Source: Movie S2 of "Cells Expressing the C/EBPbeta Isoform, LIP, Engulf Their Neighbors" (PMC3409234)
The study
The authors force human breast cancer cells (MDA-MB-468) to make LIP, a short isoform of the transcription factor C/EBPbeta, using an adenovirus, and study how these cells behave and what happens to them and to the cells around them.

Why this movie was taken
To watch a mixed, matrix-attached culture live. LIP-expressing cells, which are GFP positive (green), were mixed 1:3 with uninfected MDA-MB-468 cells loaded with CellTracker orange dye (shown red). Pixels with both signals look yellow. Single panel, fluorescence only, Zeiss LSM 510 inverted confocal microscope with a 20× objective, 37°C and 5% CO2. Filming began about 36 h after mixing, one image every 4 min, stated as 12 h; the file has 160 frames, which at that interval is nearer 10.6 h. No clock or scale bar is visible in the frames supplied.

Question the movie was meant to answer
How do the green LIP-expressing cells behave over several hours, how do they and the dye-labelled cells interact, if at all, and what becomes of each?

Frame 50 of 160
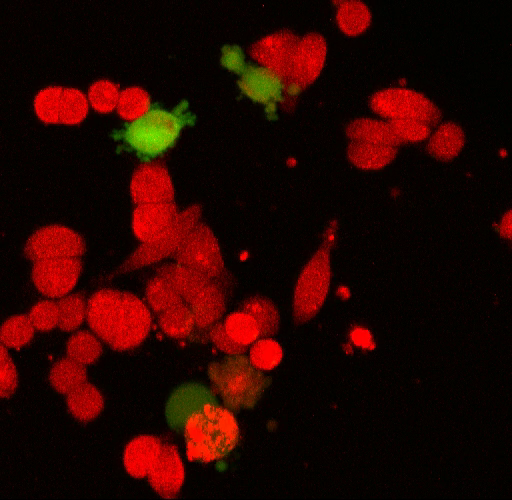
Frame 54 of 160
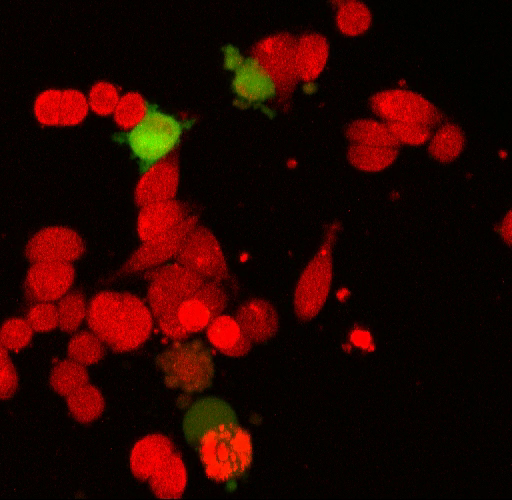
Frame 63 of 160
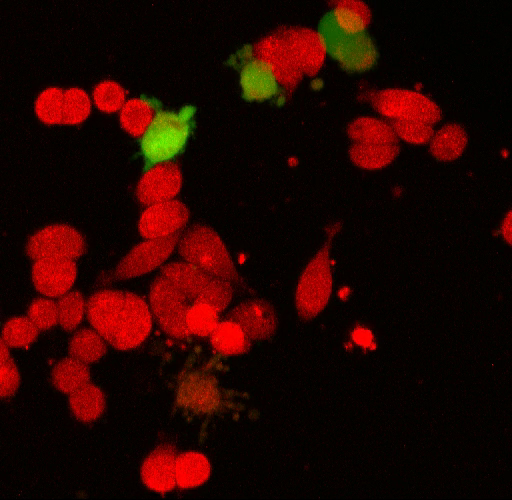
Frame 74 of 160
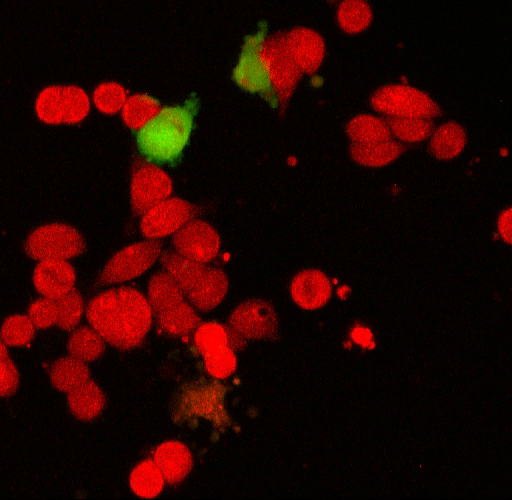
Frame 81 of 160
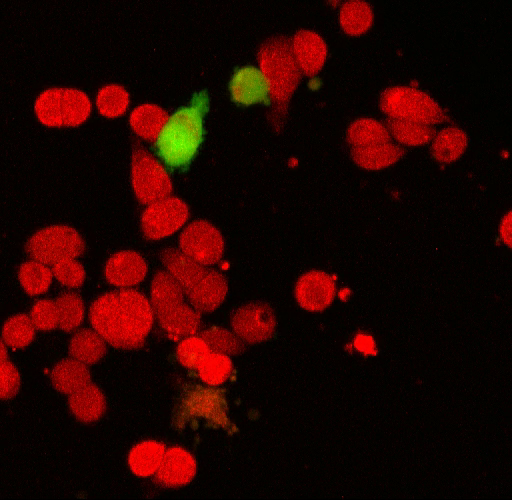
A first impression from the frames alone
Death in stages: beaded arms, recovery, compaction, hours of swelling, then loss of GFP ahead of dye within one interval. The cell beads (60-64), draws most arms back, becomes a sphere by about 122, swells and pales (128-146), then by the notes' measurements loses over 90% of GFP but about half its dye between frames 146 and 147. Soluble GFP should escape through a ruptured membrane, while CellTracker bound to cell proteins should leak less, so lysis is likely. The unusual part is the roughly five-hour gap between violent beading and rupture, with a partial return to a smooth shape. This could be secondary necrosis after apoptosis, a lytic programme, or cumulative light or viral damage. The cell was weak in GFP and drifted in, so LIP may not be the cause.

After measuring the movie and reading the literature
A blebbing cell rounds up, swells, then bursts
One dying cell that carried both colours stopped blebbing and shed some of its arms, became a ball, swelled for about 100 minutes, and then within one 4-minute interval lost about 90% of its green protein but only about half its red dye, as expected if its outer membrane burst.

What could not be tested comes first: there is no membrane-impermeant dye, z-stack, death marker or GFP-only film. The finding rests on one cell, 1 of 3 long-followed GFP cells here, and repeats in 0 of 3 other movies.

The event itself is real. A dim cell carrying GFP and CellTracker drifts into view at frame 48, already blebbing, so its death began off camera. Around frames 60-72 it bears beaded arms. It then contracts, leaving small two-colour satellites, and is a smooth sphere by about 120. Calling this recovery goes too far: 16-20% of both labels leaves the mask and the cell does not spread again.

From about 122 to 146 the sphere grows by 9% to 21% in area; the higher figure may include touching satellites, since the outline becomes less round after about 137. Mean brightness falls by about a fifth in both channels while total brightness hardly changes, which points to dilution by water entry with protein still held in. Between frames 146 and 147 green falls 90% and red 47% at a fixed outline. The three adjacent red cells and the one satellite measured are unchanged. Field red is flat; field green drops 10%, probably because green cells move out of a mask drawn on frame 146. The red remnant is stable for 52 minutes (0.65), but its pattern matches the cell just before rupture only weakly (0.25-0.36).

The best reading is osmotic rupture, with soluble protein lost and some dye retained. Rupture and the soluble/bound split are inferred.

The order of blebbing, rounding, swelling and bursting is ordinary for cells that die in a dish without being cleared. The nearest paper opened shows macrophages blebbing, then ballooning and lysing through DFNA5, including after virus infection. Pyroptotic cells swell 30-50% before sudden protein release, and swelling activates NINJ1. The nearly six hours from beading to rupture cannot be called unusual from one cell whose start was not seen.

The source paper describes what is almost certainly this cell as disintegrating into vesicles until it 'eventually fades', and Figures 1 and 6f show similar break-up. It does not mention rounding, swelling or sudden loss. The film refines the wording: the cell ends abruptly and leaves a red ghost without GFP, which would no longer score as GFP positive (inference).

The role of LIP, virus, light or engulfed material is untested. An impermeant DNA dye and a caspase reporter in LIP and GFP-only cells would settle it.

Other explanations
1. Primary lytic or autophagy-associated non-apoptotic death driven by LIP, the authors' view. For: Figure 1d-i and 6f show LIP cells broken into vesicles; no sub-G1 peak. Against: no marker in the film; this cell is weak in GFP and drifted in already dying. About 35%.
2. Accumulated light, viral or detachment damage as the cause. For: it had floated and was scanned for about 6.5 h in view. Against: most neighbours visibly persist (not counted); the authors state imaging did not harm viability. About 15%, can coexist with lysis.
3. Focus loss or detachment. Against: both labels should fall alike; they fell 90% and 47%, the outline stayed, adjacent cells and one satellite did not change. No z-stack to exclude it. About 4%.
4. GFP quenched by acidification. Against: red halves in the same interval and GFP never returns. About 3%.
5. Bleaching or display change. Against: the step is in a single cell; field red is flat and field green moves by only 10%. Below 1%.
6. True recovery after beading. Against: satellites are left, 16-20% of signal leaves the mask, and the cell does not spread again. About 5%.

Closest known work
Nearest: PMC5216131 (opened): time-lapse of macrophages that bleb, then balloon and lyse through caspase-3-cleaved DFNA5, also after viral infection. Same order; differs in cell type, markers and known trigger. What is left as new is only this sequence in one GFP/CellTracker cell of a LIP culture, with the unequal loss of the two labels.
PMC6294780 (opened): pyroptotic volume up 30-50% over about 10-13 min, then sudden permeability to proteins; here swelling lasts about 100 min.
PMC10657445 (opened): swelling activates NINJ1 in regulated necrosis; possible mechanism, untested here.
PMC8720079 (opened): before lysis dextran loss is attributed mainly to blebbing, and lysed cells lose almost all of it; similar to the shedding and GFP loss here.
PMC4490561 (opened): beaded arms of apoptotic monocytes, reported absent in the neuronal and epithelial lines tested; identity with these arms cannot be shown at 20x.
PMC3409234 (source, opened): same cell described as disintegrating and fading.
PMC6288192 and PMC12697764: seen only as search results.

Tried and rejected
- Focus, bleaching, splice and display artefacts: made very unlikely by neighbour, satellite and field measures. No duplicate frames; large whole-field changes only at 47-49, when cells drift in.
- GFP bleed-through as the source of the red fall: too small.
- Scan of four movies for local green loss with retained red: it found the known event (frame 147, 11 blocks). It also gave 5 other hits in the main movie, 8 in S1, 1 in S3, 1 in S4. The S1 region was viewed and shows moving or defocusing cells, S4 around frame 36 shows a moving cell; the other main-movie hits and the S3 hit were not viewed individually. The detector is therefore sensitive but not specific.
- Upper green cell as a second case: it rounds from about frame 108 but does not lyse by 160.
- Green halo from released GFP at 147: none; uninformative at 4 min sampling.
- First script failed on a missing module.
- Earlier version of this report gave the satellite distance as 85 px and called the rest of the field flat; the distance is about 69 px and field green varies by 10%.

